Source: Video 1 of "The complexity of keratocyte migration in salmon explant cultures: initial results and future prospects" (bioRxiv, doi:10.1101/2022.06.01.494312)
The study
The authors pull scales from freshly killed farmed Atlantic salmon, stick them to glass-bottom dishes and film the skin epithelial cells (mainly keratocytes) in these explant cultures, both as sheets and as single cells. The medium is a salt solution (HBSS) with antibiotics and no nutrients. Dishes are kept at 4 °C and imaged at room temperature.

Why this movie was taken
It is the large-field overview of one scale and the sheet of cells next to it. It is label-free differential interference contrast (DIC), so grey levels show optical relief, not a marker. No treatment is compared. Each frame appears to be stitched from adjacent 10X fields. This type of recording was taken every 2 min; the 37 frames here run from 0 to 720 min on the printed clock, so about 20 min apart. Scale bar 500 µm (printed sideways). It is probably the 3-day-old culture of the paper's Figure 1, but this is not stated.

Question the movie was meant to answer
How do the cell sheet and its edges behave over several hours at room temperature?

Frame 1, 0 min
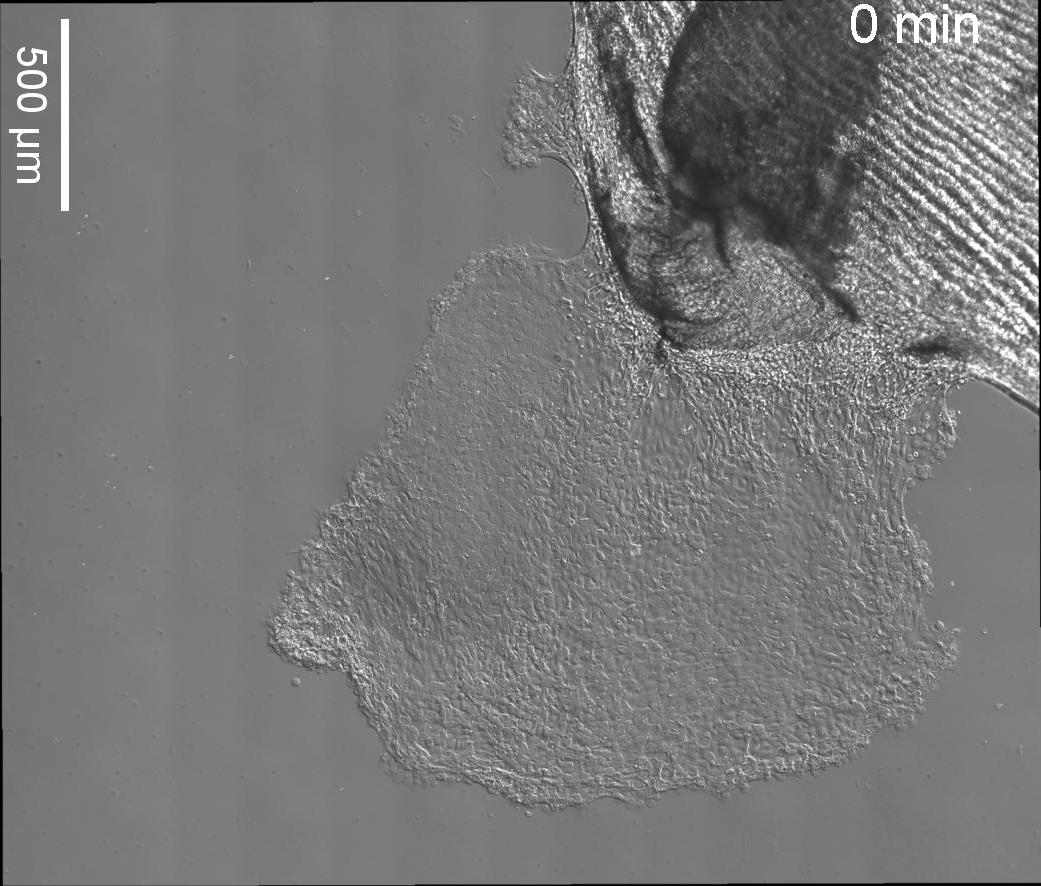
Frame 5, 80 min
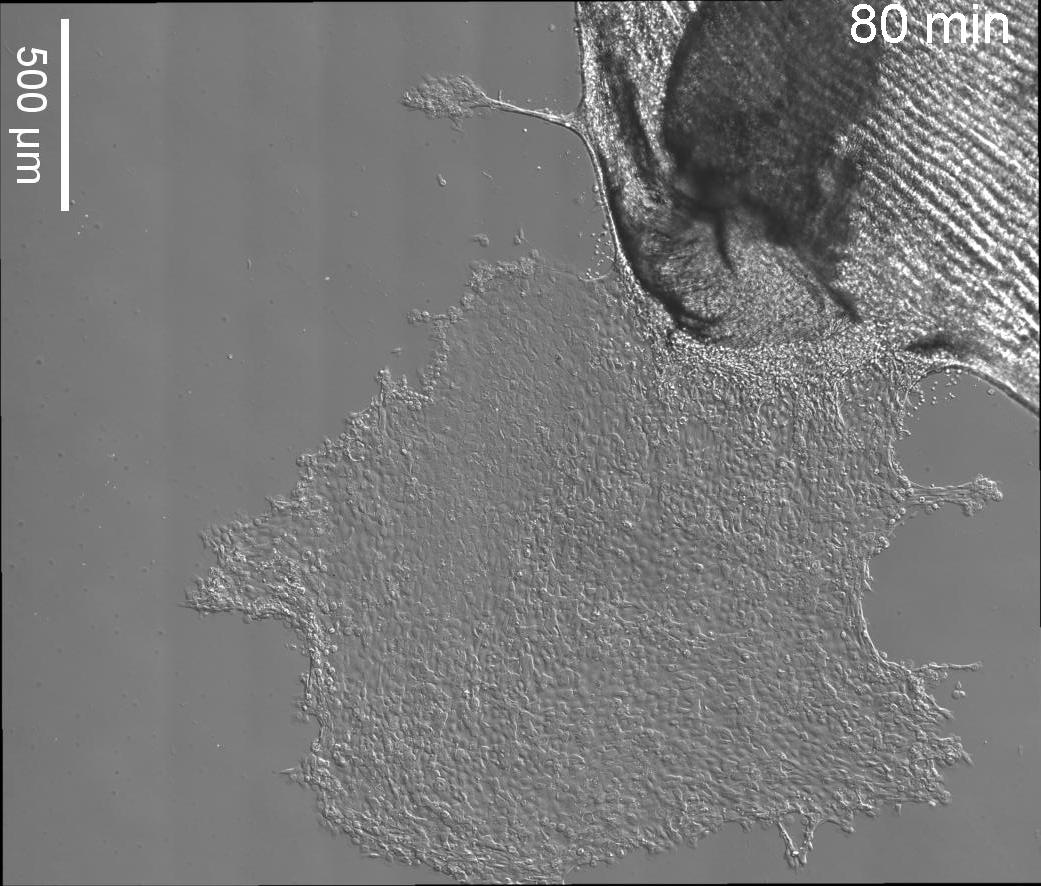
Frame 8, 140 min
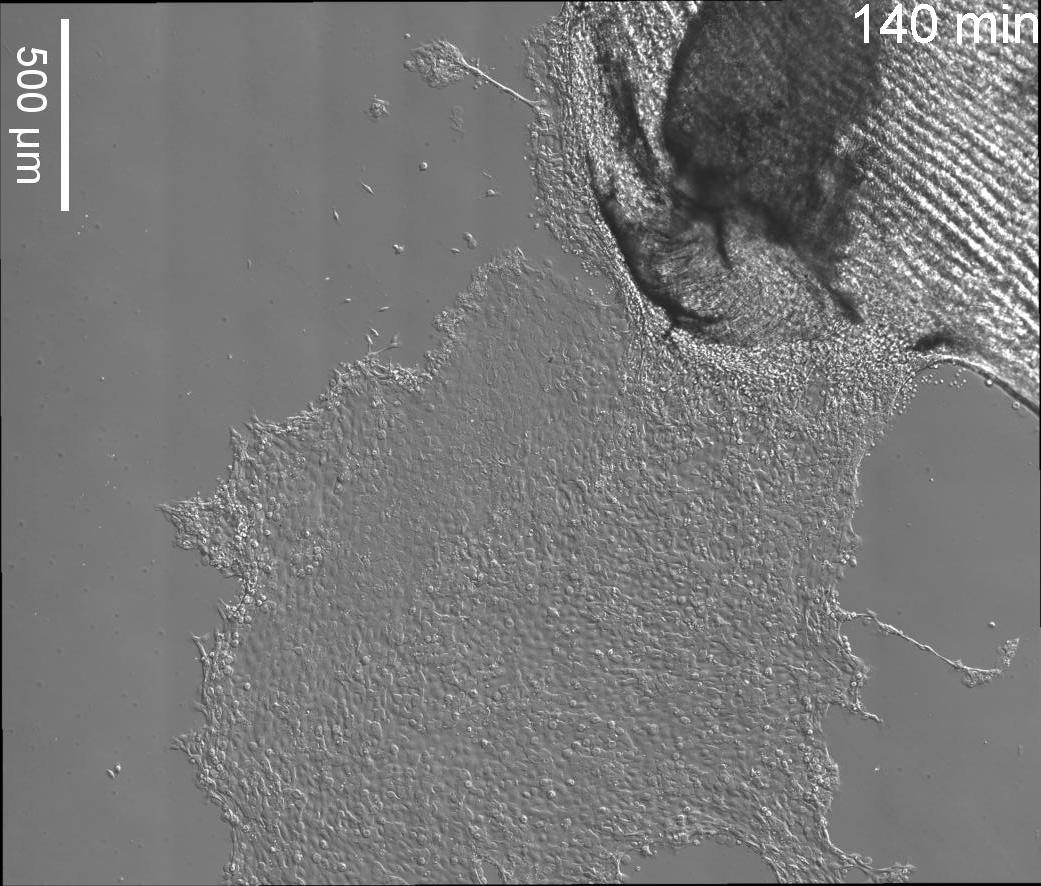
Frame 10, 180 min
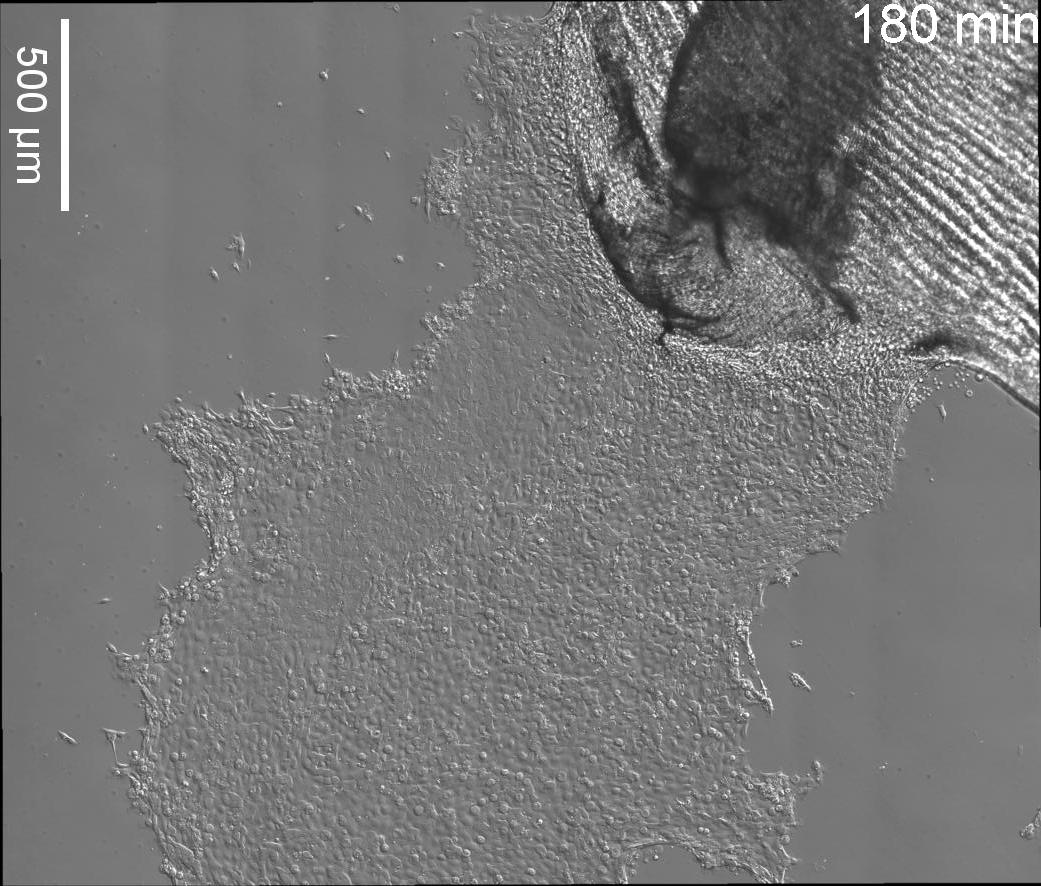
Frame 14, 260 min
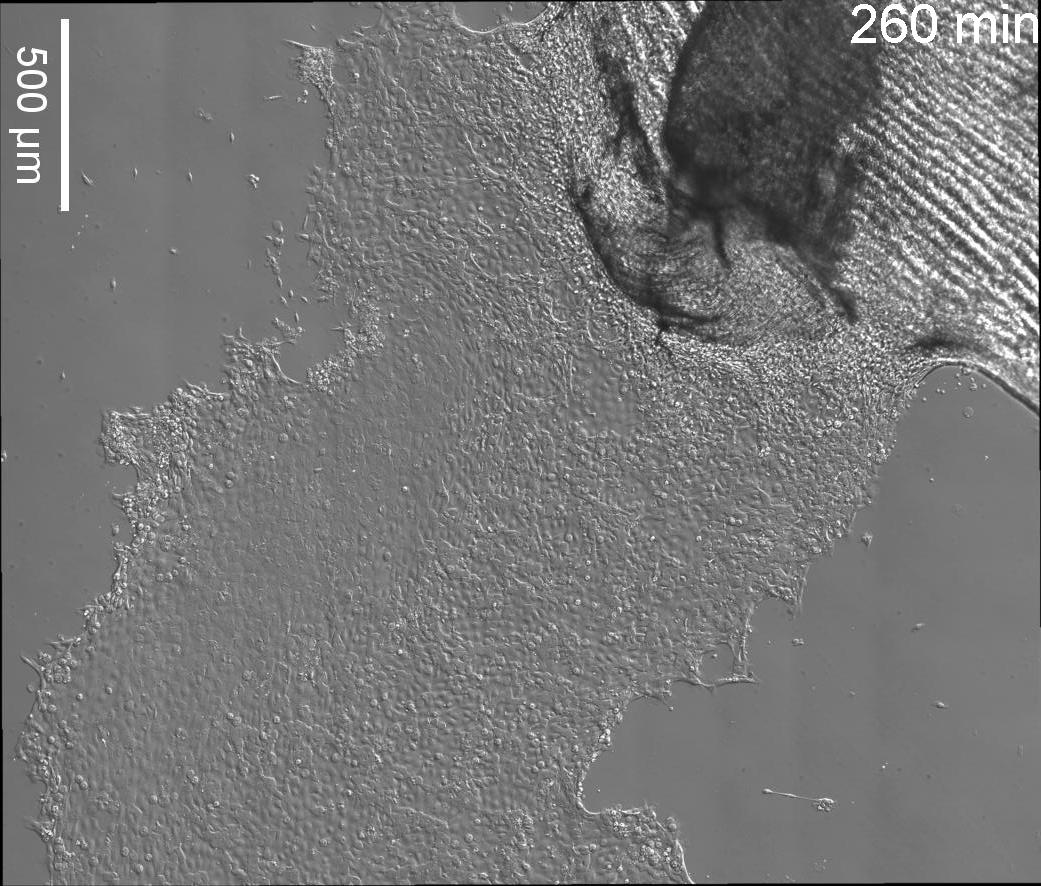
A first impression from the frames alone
The tethered outgrowth cluster turns back as the wave breaks out at its tether base. Seen: the cluster travels away for about 120 min, drawing tissue into a thin tether. Between 120 and 140 min, as the margin spreads and carries the tether base outward, the cluster swings back and the tether shortens; the wave takes it in by 180 min. Known: in other collectively migrating cells, pull on cadherin junctions can set polarity away from the pull. Inference: losing tension may have removed the cluster's directional cue, and the earlier pull may have helped trigger the wave. Elastic recoil of the tether is a simpler alternative.

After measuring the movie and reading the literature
Tethered skin-cell cluster reverses mainly along the margin
A clump of salmon skin cells on a cellular leash does reverse, mostly sideways along the tissue edge, and at least half of the leash's shortening is the sheet catching up; nothing in the movie shows that lost tension turned the clump.

What cannot be tested comes first: the movie has 20-min frames and no force, polarity marker or cut tether, so whether the turn or the base movement came first, and what caused either, is unknown.

What is seen, in one event: a small outgrowth at a salmon scale margin draws out a thin tether, reverses between 120 and 140 min, and lies in the sheet edge by 180 min. The reversal is mainly along the margin. Distance from the old margin line stays at 345-382 µm from 80 to 180 min, while the cluster moves up and then down at 5-8 µm/min.

The tether falls from 319 to 103 µm. Measured at its cluster end, 78% of that is the base being carried outward; measured at the cluster centroid, 52%. The centroid does move 66 and 85 µm baseward and comes 105 µm nearer the original base by 160 min, before moving away again. So residual pull or recoil may contribute. It is unlikely to be the sole cause, because motion is 52-59° off the tether axis.

Did the earlier pull trigger the wave? The first lobes flank the tether base by about 90-250 µm, and by 140 min the nearby front is nearly flat without a lead there. A local trigger is unlikely; a broad effect is not excluded.

Did lost tension turn the cluster? The tether shows no visible slack, though straightness does not measure force. Of three tethered clusters followed, two reversed along the margin and were absorbed; the one that lost its tether kept moving down. In the two-scale movie the cluster came from 286 to 75 µm of the scale before the margin spread, then was absorbed. That counts against tension release, but also against a general rule that the sheet does the catching up: the sheet closed at least half the gap in one of two absorbed clusters. Both reversals lie within about 20 min of nearby spreading, so an influence of the front on direction stays open.

The best account, at about 60%, is a crawling cluster on a loose leash that turned and was taken in by the advancing front. Crawling and independence of the front are inferred.

The paper mentions turning, merging, detaching and tube contact but not this event; all five figures were viewed (text). The nearest opened paper reports departure-return cycles in about half of over 100 tethers between 4T1 carcinoma cells. What remains new is the multicellular fish-skin setting, not a mechanism.

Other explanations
1. Residual tether pull or elastic recoil helps bring the cluster back (about 23%). For: straight tether; rounding of the cluster; baseward centroid motion 66 and 85 µm. Against as sole cause: tether end -1 µm in the turn interval, motion 52-59° off axis, and 163 µm further along the margin in 160-180 min.
2. Tension loss removes a direction cue (about 9%). For: timing fits within 20 min; 2 of 2 reversals lie near local spreading. Against: no visible slack (straightness is not force); the 1 cluster that lost its tether did not turn back; file05 approached the base before spreading.
3. Earlier pull triggered the wave (about 5%). For: the margin forms a cusp at the base at 20-100 min. Against: first lobes flank the base by about 90-250 µm and the 140-min front does not lead there. A broad effect is not excluded.
4. Identity or registration error (about 3%). Against: scale drift <1 px, continuous tether, areas 18-28 thousand µm². Identity after 180 min is less certain.

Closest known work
Nearest: PMC5862898 (opened): of over 100 tethers between 4T1 carcinoma cells, about 50% complete a departure-return cycle, often with the lamellipodium reversing to the tether side. Same: outward trip on a tether, reversal, reunion. Different: single cells on membrane tethers; here multicellular clusters in fish skin, and in Video 1 the sheet does at least half of the closing. Left as new: only that setting (2 absorbed clusters), not a mechanism.
PMC11360141 (opened): cohesotaxis in Xenopus mesendoderm, citing Weber 2012; source of the borrowed mechanism, untested here.
PMC8918985 (opened): keratocyte sheets with suspended cell bridges; no cluster return in the passages read.
PMC13247071 (opened): salmon keratocyte nanotubes that snap or persist; sub-micrometre height, different scale.

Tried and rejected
My first draft claimed that the cluster does not come back and that 78% of shortening is base advance. The centroid gives 52% and a partial approach to the original base, so both claims were narrowed and recoil was raised. Margin tracing before 140 min was corrupted by debris and tether; early lobes were read from gridded crops. Flow inside the sheet not attempted at 20-min spacing. Tether width is near the resolution limit. The late thread-linked cluster in frames 28-31 was excluded because its thread seemed to arise by contact. Searches 29 and 36 found nothing closer.

